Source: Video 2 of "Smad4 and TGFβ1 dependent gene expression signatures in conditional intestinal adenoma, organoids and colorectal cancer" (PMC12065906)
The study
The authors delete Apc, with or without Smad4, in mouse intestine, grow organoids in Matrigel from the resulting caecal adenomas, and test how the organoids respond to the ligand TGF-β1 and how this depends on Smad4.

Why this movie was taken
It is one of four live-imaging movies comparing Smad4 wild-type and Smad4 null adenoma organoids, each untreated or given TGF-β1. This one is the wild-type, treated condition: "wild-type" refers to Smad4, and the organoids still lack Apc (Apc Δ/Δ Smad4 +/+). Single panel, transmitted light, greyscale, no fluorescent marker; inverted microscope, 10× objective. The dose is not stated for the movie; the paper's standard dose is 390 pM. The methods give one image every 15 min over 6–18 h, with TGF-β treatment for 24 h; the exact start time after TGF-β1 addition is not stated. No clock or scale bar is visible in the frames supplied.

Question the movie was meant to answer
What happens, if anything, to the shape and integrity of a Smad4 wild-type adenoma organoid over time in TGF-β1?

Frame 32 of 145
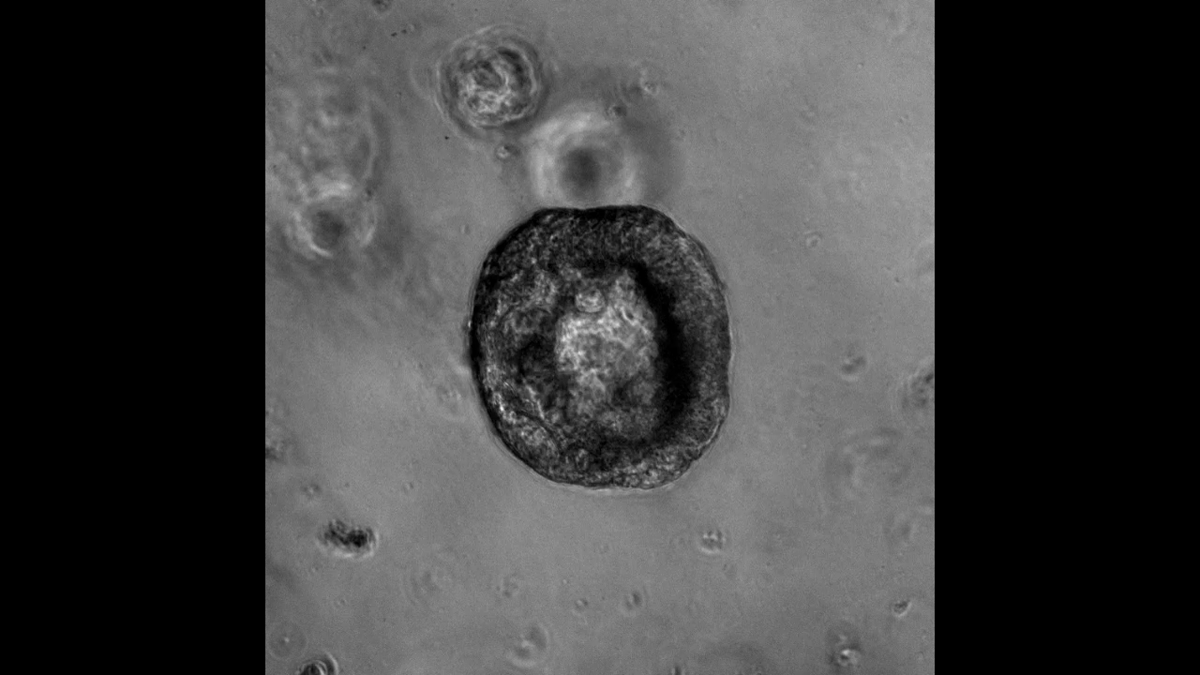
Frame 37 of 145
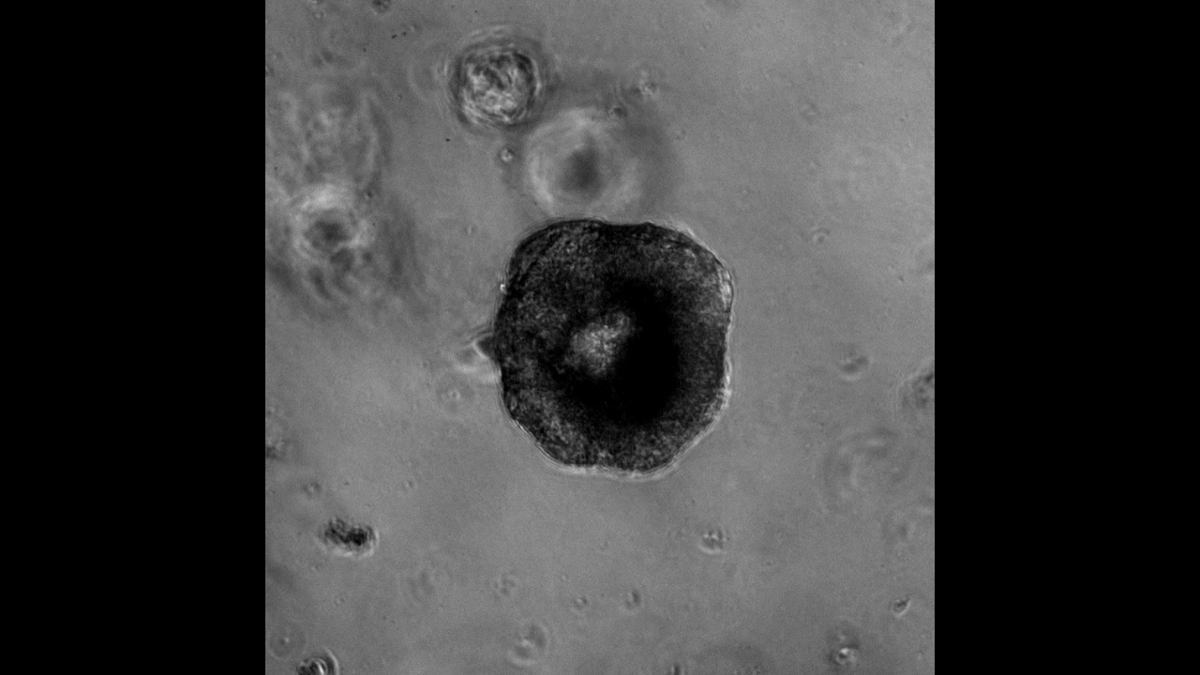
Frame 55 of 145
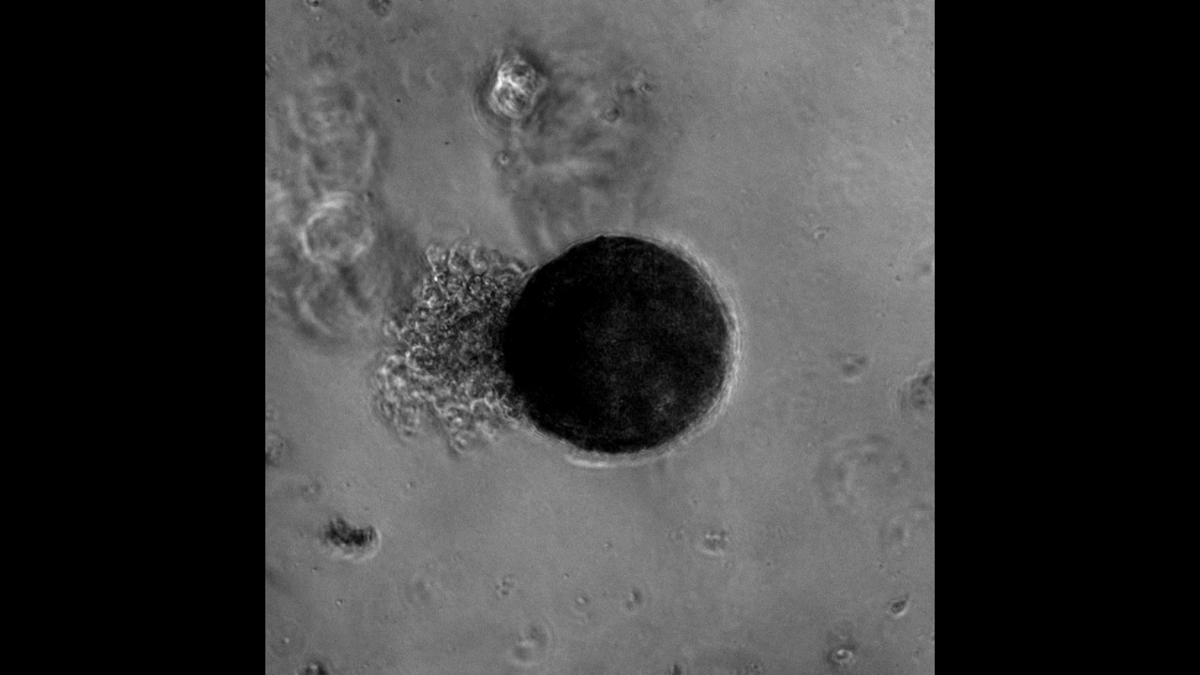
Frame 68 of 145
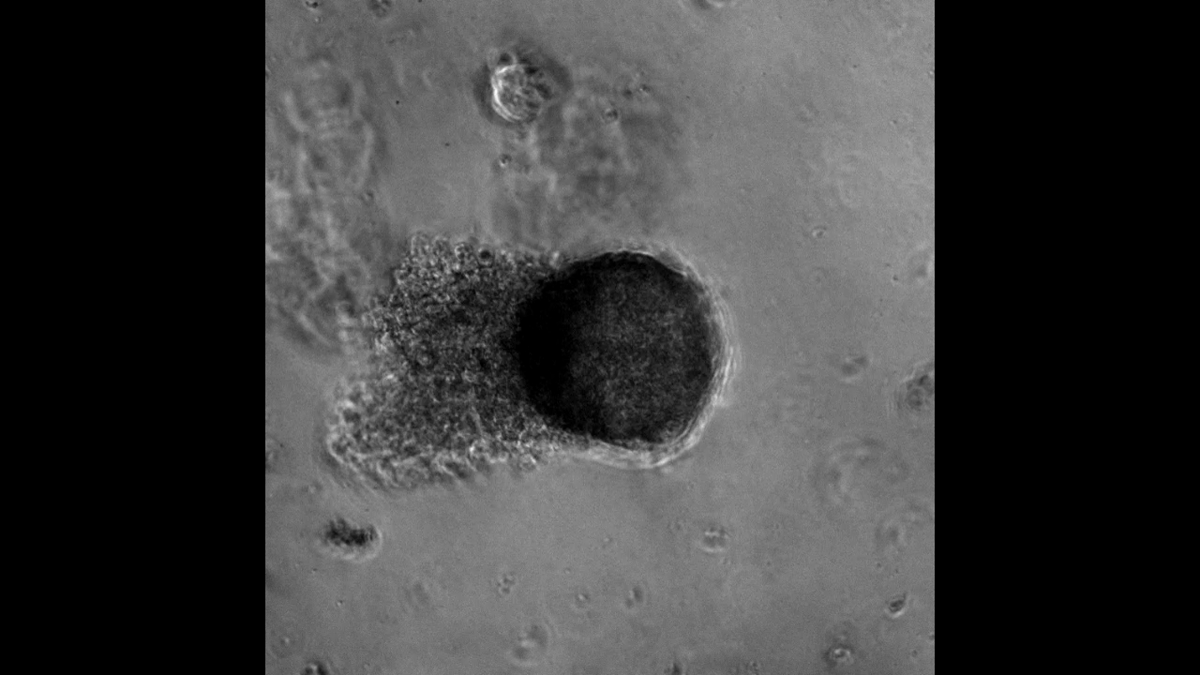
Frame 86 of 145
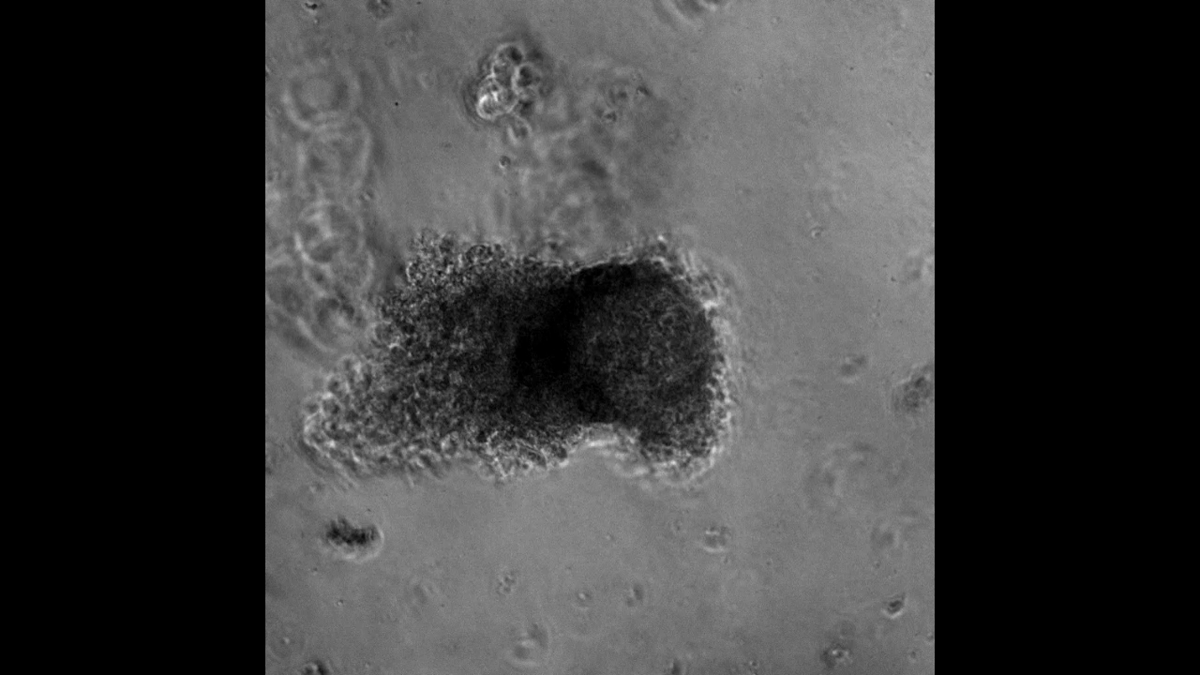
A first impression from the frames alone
Organoids of very different size change state at nearly the same time, twice. Seen: between frames 42 and 46 the small neighbour contracts and the out-of-focus neighbour beyond the pole loses its ring and becomes a diffuse patch, just before the large body erupts at 49-50. The small neighbour then separates into round bodies from about frame 70, when the large body's far side starts shedding at about 71. The out-of-focus group at the field edge also comes to look like many separate rings. Inference: size and lumen pressure differ greatly, so shared timing suggests a common clock. This could be a fixed delay after ligand addition, a medium or light stress, or a signal released by the first organoid to fail. The delay of a few hours between contraction and loosening in the small neighbour suggests a two-stage response that does not need an eruption.

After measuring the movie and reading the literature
No shared clock shown for neighbouring organoid failures
In this one film a small gut-tumour organoid really does shrink suddenly and later loosen beside a large one, but it matches the large one in time only when different kinds of event are paired, so a shared clock is not shown and, with one treated field, cannot be ruled out.

Organoids in one dish share medium, light and ligand, so if a large cyst and a tiny one fail together, something common may be timing them. The first reader proposed this for an Apc-null, Smad4 wild-type adenoma organoid and its neighbours in TGF-β1. The decisive test, many treated fields with a known addition time, cannot be run: there is one treated wild-type field. In it, one of three neighbour sites gives a clean event.

The file repeats images: 145 frames contain 73 pictures, 18 h at 15 min each. The small in-focus neighbour shrinks in one interval, images 40 to 43 (5.25 h), from a fitted radius of 39 px to 25 px. Debris beside it stays equally sharp, so this is not a focus shift. The organoid beyond the pole has a broken ring at 43 and is a diffuse patch by 46, but its ring had been fading since frame 28 and it is never in focus. The edge group changes at several times.

The large body had already collapsed at 3.0 and 4.0 h. It is unchanged when the small one contracts and erupts at 6.25 h. Like for like, the lag is 1.25-2.25 h. The first coincidence pairs a contraction with an eruption. The second does overlap, but pairs two gradual processes: frames 58-76 and 67-76. Two random times both fall within an hour of a large-body event in 60% of simulations, which makes the coincidence uninformative rather than disproved.

Of three scorable in-focus pairs in three movies, two miss a one-hour match and one is mixed. In untreated Smad4-null organoids two large cysts collapse 5.0 h apart and a third small organoid never does. In untreated wild-type the small organoid shrinks at least 3.5 h before the large one's full collapse, yet close to a partial step in it. Video 4 is not testable. These differ in genotype or treatment, so they cannot exclude tighter timing under TGF-β1. Untreated organoids also collapse then shed, so that sequence alone is not a TGF-β1 signature.

The paper reports retraction within 24 h and plots loss of round organoids by day, with no neighbour timing in what I read. Long-term imaging of other epithelial organoids found sudden collapses without observed synchrony.

I conclude, at about 70%, that no shared clock is needed here. Independence itself is inferred (about 60%), and cause is untested. The strongest evidence against me is the same-interval change of the two adjacent small organoids.

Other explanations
These can overlap, so the figures do not sum to 100%.

1. Common exposure to TGF-β1 sets a broad window, not a clock (about 45%, compatible with the best explanation). For: the paper reports over 90% of Smad4+/+ adenoma cells changed within 24 h, circular organoids near zero at 24 h, and a CC3 blot time course. Against as a precise clock: the 1.25-2.25 h collapse lag. Untested: no treated replicate, start time unknown.

2. Shared imaging or culture stress (about 25% as contributor). For: untreated organoids in 2 of 2 untreated movies also collapse and shed. Against: background is steady at 40-50, and Video 3 spreads over 5.0 h.

3. Mechanical coupling through the gel (about 15% as trigger). For: lower-left debris reads about 4 px (vertical) and 3 px (horizontal) away at 28-31 from its place at 34, as the large body collapses; the small neighbour is displaced too. Against: at 43 debris moves at most 0.6 px, over an hour later. A delayed effect is untested.

4. Signal released by the first failing organoid (about 7-10%). For: the small neighbour follows the large body's collapse, and changes with the pole neighbour. Against: it precedes the large body's visible eruption, and no outward spread is resolved. An invisible early leak is not excluded.

5. Precise clock started by ligand addition, as the first reader proposed (about 10%). For: the overlapping loosening. Against: the collapse lag here. One field cannot exclude it.

6. Focus artefact (about 3% for the small neighbour; about 35% for pole and edge neighbours). Small neighbour: nearby debris stays sharp. The others are never in focus.

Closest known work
Nearest, opened (passages): PMC7903752, long-term live imaging of pancreas and cholangiocarcinoma organoids. Same: organoids inflate then suddenly collapse, frequency varies with organoid size, and in their three-organoid analysis the authors did not observe synchronised oscillation within one culture. Differs: other tissues, reversible oscillation rather than terminal collapse, no TGF-β1. What is left as new: only the unproven same-interval change of two adjacent small organoids under TGF-β1.

PMC12065906 (source, opened): retraction and apoptosis within 24 h of TGF-β1; no neighbour timing.

PMC12092639 (passages opened): TGF-β1 on transformed intestinal organoids; flattening and spreading, with signs of disintegration in some Sox11 knockouts; no neighbour timing in the passages read.

PMC11567556 (abstract opening only): phototoxicity in live imaging of intestinal organoids; bears on rival 2.

PMC9094746 (abstract opening only): paracrine signals from intestinal cancer cells to neighbouring wild-type epithelium; a fate change, not collapse.

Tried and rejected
Global focus or stage jump at 43: rejected by debris controls. Illumination jump: none at 40-50. Duplicate frames: real, they halve the effective frame count but do not create the event. Pole ring contrast as event marker: gradual and noisy, partly hidden by the large body before 32. Local debris sharpness doubles at 31-32 (1.92 to 4.03) because the speck moves into the window or focus changes; it is not near 43. Background phase correlation in low-texture windows gave spurious shifts and was not used. Small-neighbour area before about 28 is unreliable segmentation. Automated size of Video 1's small organoid was unreliable; read by eye. Video 1 large area at 19-25 and Video 4 frame 13 are segmentation dropouts, ignored.

